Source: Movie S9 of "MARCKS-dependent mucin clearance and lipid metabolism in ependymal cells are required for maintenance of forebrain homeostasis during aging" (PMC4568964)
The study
The authors examine ependymal cells, the epithelial lining of the brain ventricles, in young (2-month) and old (2-year) mice, and ask where MARCKS, a protein kinase C substrate, is located and what it does there. They use fixed tissue, live imaging and conditional deletion of MARCKS.

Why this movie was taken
It follows MARCKS live in old tissue; a companion movie shows a young wholemount. A MARCKS::YFP construct was electroporated into the brain of a 2-year-old wild-type mouse; the ventricular wall was harvested 60 h later as a wholemount, kept ex vivo for up to 36 h, and imaged by time-lapse. Gray is MARCKS::YFP fluorescence, in a single panel. PMA, a pharmacological protein kinase C activator, is added during the recording; the frame of addition is not marked. Frame interval, total duration and scale are not given. The match to S9 rests on caption and file order; no label in the frames confirms it.

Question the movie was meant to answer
Does the distribution of MARCKS::YFP in old ependymal cells differ before and after PMA, and if so, how?

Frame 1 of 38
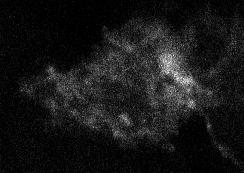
An ependymal cell in the lining of an old mouse's ventricle is expressing MARCKS::YFP. Ependymal cells form a ciliated epithelium between cerebrospinal fluid and brain tissue, moving fluid at their apical face and handling secretion and uptake there. From work in other cells, MARCKS is known to sit on the inner face of the plasma membrane, held by a myristoyl anchor and by a basic domain that binds acidic lipids such as PIP2; there it sequesters PIP2 and binds actin. Protein kinase C phosphorylates that domain, weakening its hold, so MARCKS can move into the cytosol. PMA tests whether MARCKS in old cells can still make that switch.

At the start, presumably before PMA, MARCKS is spread unevenly through the cell rather than confined to a sharp outline. A dense band lies along one side, a smaller cluster near the opposite edge, and a dimmer central region may be the nucleus. Such a pattern could mean that much MARCKS is already off the membrane, but a face-on view of the apical membrane would also look diffuse, and the signal is weak. A thin labelled strand leaving the cell may be a process or part of a neighbour's border. Weak signal beyond the dense band may belong to an adjoining cell.

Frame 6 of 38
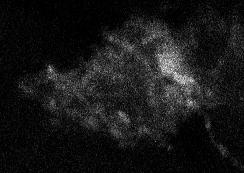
MARCKS holds a steady distribution in this old ependymal cell: the dense band on one side, the smaller cluster near the opposite edge and the diffuse signal between them all persist, and the cell keeps its outline. Small differences in the band's brightness and breadth are no larger than the frame-to-frame noise. There is no visible shift of MARCKS from edge to interior or back, so either PMA has not yet been added or it has had no detectable effect so far.

The stability says something about the dense band. Freely diffusing protein usually evens out within seconds across a cell, so a lasting concentration suggests MARCKS is being retained there, perhaps on folded or overlapping membrane, on vesicles, or in actin-rich cortex. A thicker part of the cell could also look brighter without any binding. Without a membrane or organelle marker, these remain guesses, and this interval serves best as a provisional baseline.

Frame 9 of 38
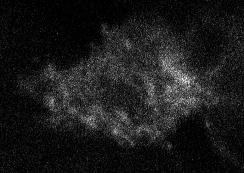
MARCKS abruptly changes its apparent distribution at the end of this interval, after staying stable through the preceding frames. In a single step, the broad part of the dense band fades, leaving a narrower ridge, while the opposite margin and the cytoplasm around the dim centre become relatively brighter. That centre now stands out as a rounded region with a brighter inner border, consistent with a nucleus that largely excludes MARCKS.

If PMA has just been added, protein kinase C could be phosphorylating MARCKS and releasing it from the band into the cytoplasm. The loss is only partial, though, and the thin strand outside the main cell body also dims and blurs at the same step. So many structures changing together could equally mean a different optical plane, perhaps because adding the drug disturbed the tissue. One frame cannot separate these; continued redistribution would favour MARCKS release, whereas an immediate new plateau would fit a focus shift better.

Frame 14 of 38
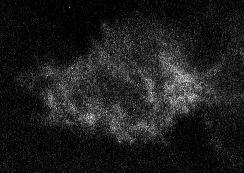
MARCKS settles into its new arrangement after the single-step change, with only a modest further shift inside the dense band. The end of the band farthest from the outside strand fades by roughly another fifth, unevenly, while the part near the strand's base gains slightly. The band stays the brightest region, the curved strip beside the presumed nucleus persists, and the clusters along the opposite margin remain in place. The central region stays dim, so there is no visible entry of MARCKS into it.

This near-plateau fits a shift in optical plane, with smaller depth changes continuing. The outside strand dims and partly returns between frames, and the strip stays crisp even when the strand is faintest, as expected if the two lie at different depths. It does not rule out PMA, however. In other cells protein kinase C can release MARCKS within minutes, so with an unknown frame interval a response could have nearly finished in one step. If so, it was partial: a concentrated pool remains, either still bound to membrane or actin, or simply where the cell is thicker.

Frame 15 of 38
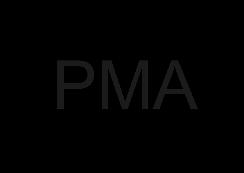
The old ependymal cell is now presumably being exposed to PMA: a title card reading "PMA" replaces the image, so the cell itself is not visible and the loss of signal says nothing about MARCKS. The card most likely separates the recording before the drug from the recording after it, though how much time passes across it is unknown.

This corrects the earlier suggestion that PMA might have caused the single-step change around frame 9. That change came before the card, so it was more probably a focus shift or spontaneous rearrangement.

The untreated baseline is therefore MARCKS spread through the cell body, denser on one side and along parts of the opposite margin, and sparse over the presumed nucleus. PMA mimics diacylglycerol and, in other cells, activates protein kinase C, which releases membrane-bound MARCKS. If much MARCKS is already off the membrane here, little further redistribution would be expected.

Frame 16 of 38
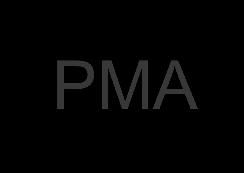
The ependymal cell is still hidden behind the "PMA" title card, which is only fading in, so this interval shows nothing about where MARCKS is or whether protein kinase C has been activated. The card's brightening is an editing effect, not fluorescence, and these frames cannot be counted as time under the drug.

The useful test comes when the cell returns. If PMA releases membrane- or cortex-bound MARCKS, the dense band and the clusters along the opposite margin should weaken relative to the cytoplasm, and the change should last over several frames. If those pools are already insensitive to protein kinase C, or are simply thicker parts of the cell, they should persist. Because focus probably shifted before the card, an abrupt difference across it would not by itself show a response to PMA.

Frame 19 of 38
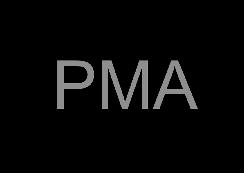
The ependymal cell remains out of view behind the "PMA" card, so these frames give no evidence about where MARCKS is or whether protein kinase C has responded. The steady brightening is the card's fade-in and carries no biological signal.

The unseen gap still matters for reading what follows. In other cells PMA is broken down far more slowly than diacylglycerol, so it keeps protein kinase C active instead of giving a brief pulse, and MARCKS released from the membrane would be expected to stay off for some time. A response could therefore already be complete when the cell returns. Very long exposure, typically hours, can instead deplete the kinase and let MARCKS rebind. Since the length of the gap is unknown, the first images afterwards may show an endpoint and not the onset of any response.

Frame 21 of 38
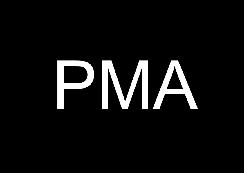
The ependymal cell is still hidden behind the "PMA" card, now at full brightness, so nothing new can be said about MARCKS or protein kinase C activity.

When the cell returns, an unchanged pattern would have more than one meaning. MARCKS in the old cell might already be largely phosphorylated and off the membrane, leaving protein kinase C little to release. Alternatively, the kinase might be poorly activated in this tissue, or the remaining MARCKS might be held where phosphorylation does not free it. This movie has no readout of kinase activity or MARCKS phosphorylation to separate these. The companion young wholemount is the natural comparison: a clear response there would show that the drug and construct can work under similar conditions, though not that protein kinase C was activated in this particular cell.

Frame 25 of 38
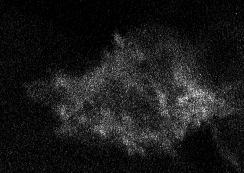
MARCKS comes back into view after the presumed PMA addition with its arrangement broadly preserved. The dense band on one side of the ependymal cell is still the brightest region, the curved strip beside the presumed nucleus remains, and patches persist along the opposite and adjoining margins. The centre is still dim, and the thin strand outside the cell is visible again.

So far, the cell shows no wholesale release of MARCKS from these concentrated pools. That would fit an old cell in which much MARCKS was already off the membrane, leaving protein kinase C little to move, with the remaining pools perhaps held on vesicles or actin. Weak kinase activation, too little time in the drug, or a band that is simply thicker cytoplasm would look the same. A modest shift could also hide in this noise, so the following frames must show whether the pattern lasts.

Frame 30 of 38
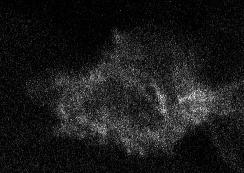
MARCKS shows no lasting wholesale redistribution in this old ependymal cell after presumed PMA exposure; instead, the cell alternates between two reversible appearances. In one, the presumed nucleus is clear, the curved strip beside it is crisp and the outside strand nearly vanishes; in the other, the strand and the broad, branching dense band return while the strip and nucleus blur. The cell goes from the first to the second and back again, which release by protein kinase C, sustained under PMA, would not be expected to do. The whole cell also moves slightly sideways with each swap, as it would if the tissue itself were shifting.

The coordinated swap fits small depth shifts, strengthening that reading of the step around frame 9. It also suggests that strip and strand lie at different but partly overlapping depths. In comparable views most of the concentrated pools persist, but the end of the band farthest from the strand is about a third weaker than before the card. That decline began before the card and brings no matching rise in the interior, so imperfectly matched depth or slow local change explains it at least as well as release. The rest fits MARCKS already being largely off the membrane and insensitive to PMA, but ineffective kinase activation remains possible.

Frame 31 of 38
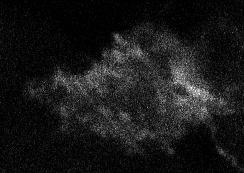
The ependymal cell returns in one step to the appearance with the broad, branching MARCKS band and the outside strand, while the strip beside the presumed nucleus dissolves into diffuse signal. MARCKS has a known route to reversible release, since in other cells calcium-calmodulin can also lift it off the membrane, but that would not readily make a strand outside the cell body reappear along its earlier course just as the nuclear border blurs. A small change in the depth being viewed explains both better.

At this depth the band is again the brightest MARCKS pool, branching around a small MARCKS-poor gap that could be a vacuole or a fold, and patches still line the opposite margin. This pool has therefore not been visibly emptied during presumed PMA exposure. A partial loss remains possible, and persistence alone does not show whether protein kinase C was activated.

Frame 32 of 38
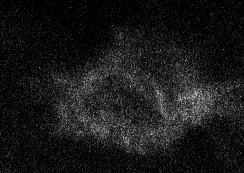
The ependymal cell swaps back in a single step to its nuclear-level appearance. MARCKS again surrounds a large, dim oval, the presumed nucleus, and the narrow strip along its border re-forms, while the branching band softens into a diffuse patch and the outside strand almost disappears. Taken alone, the band's fading could pass for protein kinase C releasing MARCKS into the cytoplasm, but the band recovered after similar fading earlier, so another change in viewing depth is more likely.

At this level, MARCKS lies mostly in the cytoplasm around the nucleus, without a sharp line at the cell's edge. That fits a largely internal pool in this old cell, probably on vesicles or other internal structures or in solution, although blur and the overall dimness could hide a thin membrane layer. The nuclear region stays MARCKS-poor, so presumed PMA exposure has not visibly driven MARCKS into it.

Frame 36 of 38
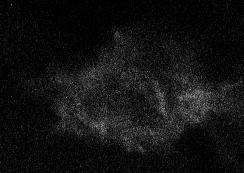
MARCKS keeps its arrangement in this old ependymal cell late in the presumed PMA exposure. The strip beside the presumed nucleus persists throughout, the dense band remains the brightest pool, and patches stay along the opposite margin. The band's bright ridge and the outside strand sharpen together midway, then soften again, as in the earlier depth shifts. Strip and ridge are visible together here, so these pools overlap in depth.

At the end, the whole cell dims in one step: band, strip, cytoplasm and presumed nuclear region all lose about a quarter to a third of their signal, and even the area outside the cell darkens. Protein kinase C releasing MARCKS would move it from the band into the cytoplasm, brightening one relative to the other, so a shared, nearly proportional loss points instead to detection; bleaching would normally be more gradual. The persistent pools still fit MARCKS that is largely internal and insensitive to PMA, though kinase activation remains unverified.

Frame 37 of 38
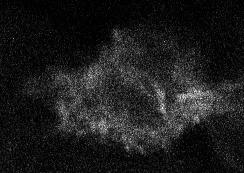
MARCKS regains its earlier brightness across the ependymal cell in one step, so the preceding dimming was not a lasting loss of protein. Cytoplasm, opposite margin, dense band and strip recover together in nearly the same proportion, which argues against bleaching and against MARCKS moving between pools. The outside strand stays faint throughout, as if the depth being viewed hardly changed, so a brief change in detection is the likely cause. The strip and the ridge along the band stand out again simply because everything is brighter, and need not mean new MARCKS binding.

Late in the presumed PMA exposure, MARCKS therefore occupies much the same places as before the card: spread through the cytoplasm, concentrated in band and strip, and sparse over the nuclear region. The exception is the end of the band farthest from the strand, which is weaker than it was just before the card, continuing a decline that began earlier. The other pools show no sustained release. That fits MARCKS already being largely off the plasma membrane, though a small membrane fraction could go unseen, and kinase activation is still untested here.

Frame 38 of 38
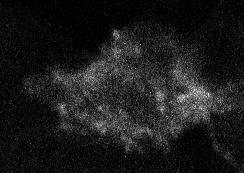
The ependymal cell ends the recording with its main MARCKS pools still in place, after one more single-step swap of appearance. The strip beside the presumed nucleus breaks into two soft patches, while the outside strand returns and the band again branches around its MARCKS-poor gap. MARCKS leaving the strip could look like this locally, but the strand's simultaneous return along its earlier course fits another change in viewing depth better.

Across the movie, then, MARCKS lies mostly within the cell body both before and after presumed PMA addition. Away from the band, the interior is about as bright as the edge just before the card and stays so to the end; only one end of the band weakens, and that began before the card. In the companion young wholemount, MARCKS starts as a bright rim around an interior about 0.4 times as bright, and after the same card the interior fills steadily until it is more than twice as bright as the edge. The contrast fits MARCKS in this old cell being already largely off the plasma membrane, perhaps because it is phosphorylated or membrane binding has weakened with age. One cell of each age cannot establish an age effect, and nothing here confirms that protein kinase C was activated in this one.

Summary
MARCKS normally sits on the inner face of the plasma membrane, where it binds acidic lipids such as PIP2 and actin. In other cells, protein kinase C phosphorylates its basic domain and releases it into the cytosol [PMC5964646], and PMA can force this switch. In this old ependymal cell, MARCKS::YFP already lay mostly within the cell body before the drug: diffuse, with a dense band on one side, patches along the opposite margin and little signal over the presumed nucleus (frames 1-14). At frame 9 the band narrowed in one step, before any marked drug addition. The "PMA" card hid the cell in frames 15-24. From frame 25 MARCKS was back in view, still largely internal. Through frame 38 the cell alternated between reversible appearances, probably small depth changes, without wholesale redistribution. One end of the band did weaken lastingly, leaving the band brightest nearer the base of the outside strand, but most of that change preceded the card. A one-frame dimming at frame 36 affected the whole image and was probably a change in detection. The frame interval is unknown, so no response can be timed.

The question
Largely answered for this cell: no clear PMA-linked redistribution. Away from the dense band, the interior is about as bright as the edge just before the card (ratio 0.96-1.01, frames 9-14) and after it (0.94-1.08, frames 25-38). The same measure detects a response in the companion young cell, where the interior starts at about 0.4 times the edge, reaches 0.6 at frame 25 and 2.4 at frame 38. The old cell thus differs from the young one both before the drug, in lacking a bright rim, and after it, in lacking interior filling. In another companion movie, cultured ependymal cells also move MARCKS off the membrane after PMA, within 300 s by its title card. The exception in the old cell is the end of the band farthest from the strand, about a third weaker after the card in comparable views; the decline began by frame 9 and the interior shows no matching gain. This fits MARCKS already being largely off the membrane in old cells. One noisy cell, depth shifts and the absence of a membrane marker or kinase readout leave small changes, and failed kinase activation, possible.

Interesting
1. MARCKS concentrates in a band that branches around a MARCKS-poor gap (frames 31, 38). It could be a vesicle- or actin-rich region; in airway epithelial cells, MARCKS is found on mucin granule membranes [PMC3184067]. Confidence that part of the band persists is high, that its far end truly loses MARCKS low; its identity is a guess. Co-imaging with vesicle, mucin and actin markers, plus photobleaching recovery, would test retention.

2. A narrow MARCKS strip borders the presumed nucleus (already clear in frames 9-14, and in 32) and appears as two patches in frame 38. It could be perinuclear membrane, such as Golgi or endosomes, or cytoplasm squeezed between nucleus and band. In HeLa cells a phorbol ester sends phosphorylated MARCKS to the perinuclear region [PMC3978357], but here the strip precedes the card. Confidence in the strip is high, in its identity low. A nuclear dye, organelle markers, phospho-MARCKS staining and z-stacks would distinguish these.

3. A thin MARCKS-positive strand runs from the cell body (frames 1, 38). It could be a process of this cell, as cultured ependymal cells in a companion movie also bear thin MARCKS-positive processes, or a neighbour's border. Confidence in its presence is high, in its origin low. Three-dimensional imaging with a membrane label, cilia and junction staining would resolve it.

